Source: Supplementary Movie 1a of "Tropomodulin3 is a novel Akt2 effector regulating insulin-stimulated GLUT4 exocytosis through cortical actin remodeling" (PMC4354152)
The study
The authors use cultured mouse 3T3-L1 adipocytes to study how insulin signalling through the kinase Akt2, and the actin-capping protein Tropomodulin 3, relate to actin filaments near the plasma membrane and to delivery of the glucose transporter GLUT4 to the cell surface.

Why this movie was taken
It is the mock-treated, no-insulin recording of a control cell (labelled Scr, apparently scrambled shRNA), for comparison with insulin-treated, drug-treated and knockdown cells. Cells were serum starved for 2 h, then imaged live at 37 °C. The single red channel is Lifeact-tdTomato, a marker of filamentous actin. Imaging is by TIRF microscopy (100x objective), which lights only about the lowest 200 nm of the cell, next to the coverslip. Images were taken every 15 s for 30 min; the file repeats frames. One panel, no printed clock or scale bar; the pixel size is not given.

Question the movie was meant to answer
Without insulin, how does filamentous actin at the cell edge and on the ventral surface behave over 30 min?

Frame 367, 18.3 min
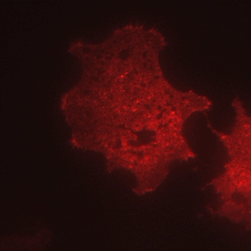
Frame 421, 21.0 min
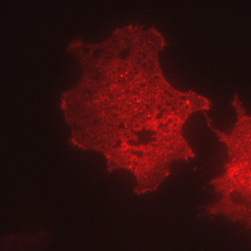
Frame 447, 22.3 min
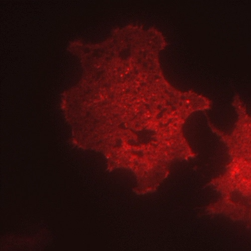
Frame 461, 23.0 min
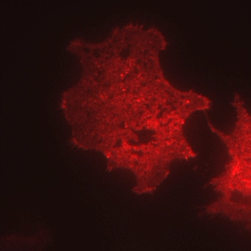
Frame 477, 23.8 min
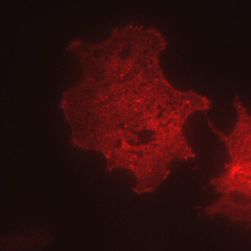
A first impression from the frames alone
The neighbour builds a large, streaky ventral actin domain without insulin while the main cell does not. The frames show a broad domain emerging in the neighbour from about 17 to 18 min. It becomes a star-like or streaky focus at about 22 to 24 min, and is partly clipped after about 26 min. My notes put the middle of the neighbour at about 1.3 times the main cell's brightness at the start and 2.3 times near the end. At 30.0 min the main cell dims while the neighbour stays bright, so bleaching or field-wide illumination does not explain the divergence. Streaks suggest filament bundles or a contractile convergence rather than puncta. Possible causes (inference) are spontaneous cortical actin assembly, a contractile focus, local flattening of the membrane into the TIRF field, or Lifeact redistribution. In a no-insulin control this matters, because a spontaneous rise could resemble a stimulated response.

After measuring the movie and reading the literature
Unstimulated neighbour cell gains a bright actin patch
In a no-insulin control movie, part of the underside of one neighbouring fat cell nearly doubles in actin-marker brightness over 30 minutes, but one colour cannot tell new actin from membrane settling closer to the glass, and other unstimulated cells show uneven local changes of similar relative size.

First, what cannot be tested: there is one colour and no membrane marker, so new actin cannot be told apart from membrane moving closer to the glass. The event is one patch in one cell, cut by the frame edge and clipped late.

The movie is the no-insulin control for insulin's effect on actin beneath fat cells. A patch in the neighbour's body rises from 1.43 times the main cell's brightness in the first minute to 2.55 times in the last. In 26 same-size patches of the main cell the late ratio is 1.00, SD 0.07, maximum 1.13. Other parts of the neighbour largely do not follow, so illumination or bleaching does not explain it. Both cells share swings of up to 40%, which make raw brightness misleading.

Timing is not as first described. The lower patch brightens from the start; the upper patch takes off near 19.5 min and spreads. Clipping begins around 20-22 min and is heavy after 26 min.

Measured against its own cell, the patch is not exceptional: 1.33-fold, against 1.24-1.56 in five other unstimulated cells and 1.23 in the main cell. One cell in movie 2c also has a larger raw rise (1.98 against 1.89), although at a protrusion with puncta. None of four movies shows the same broad streaky domain by eye, but all are knockdowns or mutants.

Fine contrast rises inside the patch before heavy clipping (0.044 to about 0.066), stays near 0.042 in a non-rising part of the same cell and falls in the main cell's centre. Edge sharpness does not change. This argues against whole-cell refocusing and mildly favours local actin assembly (about 45%). Against it, the upper patch first brightened smoothly without gaining contrast, as expected if that region settled closer to the glass (about 40%). A contractile focus is unlikely: a test that recovers 5% contraction per 30 s found none. My earlier flow test was insensitive. Slower contraction remains possible.

The paper does not report this. Fig. 5b crops almost all of the neighbour away; Supplementary Fig. 4a shows nearly flat mock traces, with a bump near 28 min that coincides with the shared swing seen here (inference).

The nearest opened work is PMC3206032: spontaneous ventral actin waves in U2OS cells, which move and fade within 15 min. What is left as new is a single persistent, slowly spreading example in an unstimulated fat cell. It is a caution about reading local brightness as stimulation, with low general interest.

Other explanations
1. Local membrane or cell body settling closer to the glass, about 40%. FOR: evanescent intensity depends steeply on height (established knowledge); smooth early rise without contrast gain in the upper patch; the whole visible neighbour gains 1.18-fold against the main cell. AGAINST: new bright streaks and later contrast gain; neighbour edge and non-rising area unchanged. Not excluded.
2. Actomyosin contraction or convergence, about 5%. FOR: streaky look. AGAINST: upper and lower halves show no approach per 30 s at 15-24.5 min (mean -0.16, SEM 0.11 px); the same test recovers injected contraction of 5% (1.05 of 1.30 px) and 10% (2.11 of 2.60) per 30 s. Slower contraction (2% or less) is not excluded. The first flow test was insensitive: it read 0.45 px for an injected 2 px.
3. Illumination, bleaching, focus or display artefact, about 5%. FOR: field-wide swings and late clipping. AGAINST: ratio rises before heavy clipping; other neighbour parts do not follow.
4. Lifeact redistribution or unrecorded stress on that cell, about 5%; untestable here.

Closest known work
Nearest opened: PMC3206032 (passages): spontaneous ventral F-actin waves in 60% of U2OS cells under TIRF; gain above 30%, lifetime 1-15 min, mean 1.61 micrometres/min. Same: spontaneous ventral gain away from the edge. Differs: those move and fade; this patch stays and is still bright relative to the main cell at 30 min. Left as new: one example of a slow, persistent, bounded brightening in an unstimulated fat cell, with mechanism untested.
PMC4354152 (source, opened): ventral Lifeact rises with insulin, nearly flat in mock.
PMC5316839 (opened, passages): Arp2/3-driven vortices, stars and asters in HeLa basal cortex; much finer structures seen by super-resolution.
PMC3423385 (opened, passages): 3T3-L1 TIRF of microtubules and GLUT4; nothing on actin domains in what I read.
PMC5140269 and PMC5708734: abstracts only. PMC4914018: could not be opened.

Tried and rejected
Field-wide brightness change: present, removed by the ratio to the main cell. Stage drift: about 7 px, corrected; left edge then stays within about 3 px. Dark-hole tracking: y 203-208, last bin 211.6, threshold unreliable there. Flow test of a check: found insensitive and replaced by a validated one. Cell-wide refocusing: no trend in neighbour edge sharpness. Single onset at 17-18 min: replaced by two phases. My own first claim that the rise was exceptional among unstimulated cells: withdrawn, since the same own-cell measure gives 1.33 here and 1.24-1.56 elsewhere. 2c secondary cell: its raw 1.98 rise is at a protrusion with puncta, different in form but not smaller. Clip-free late measurement impossible.

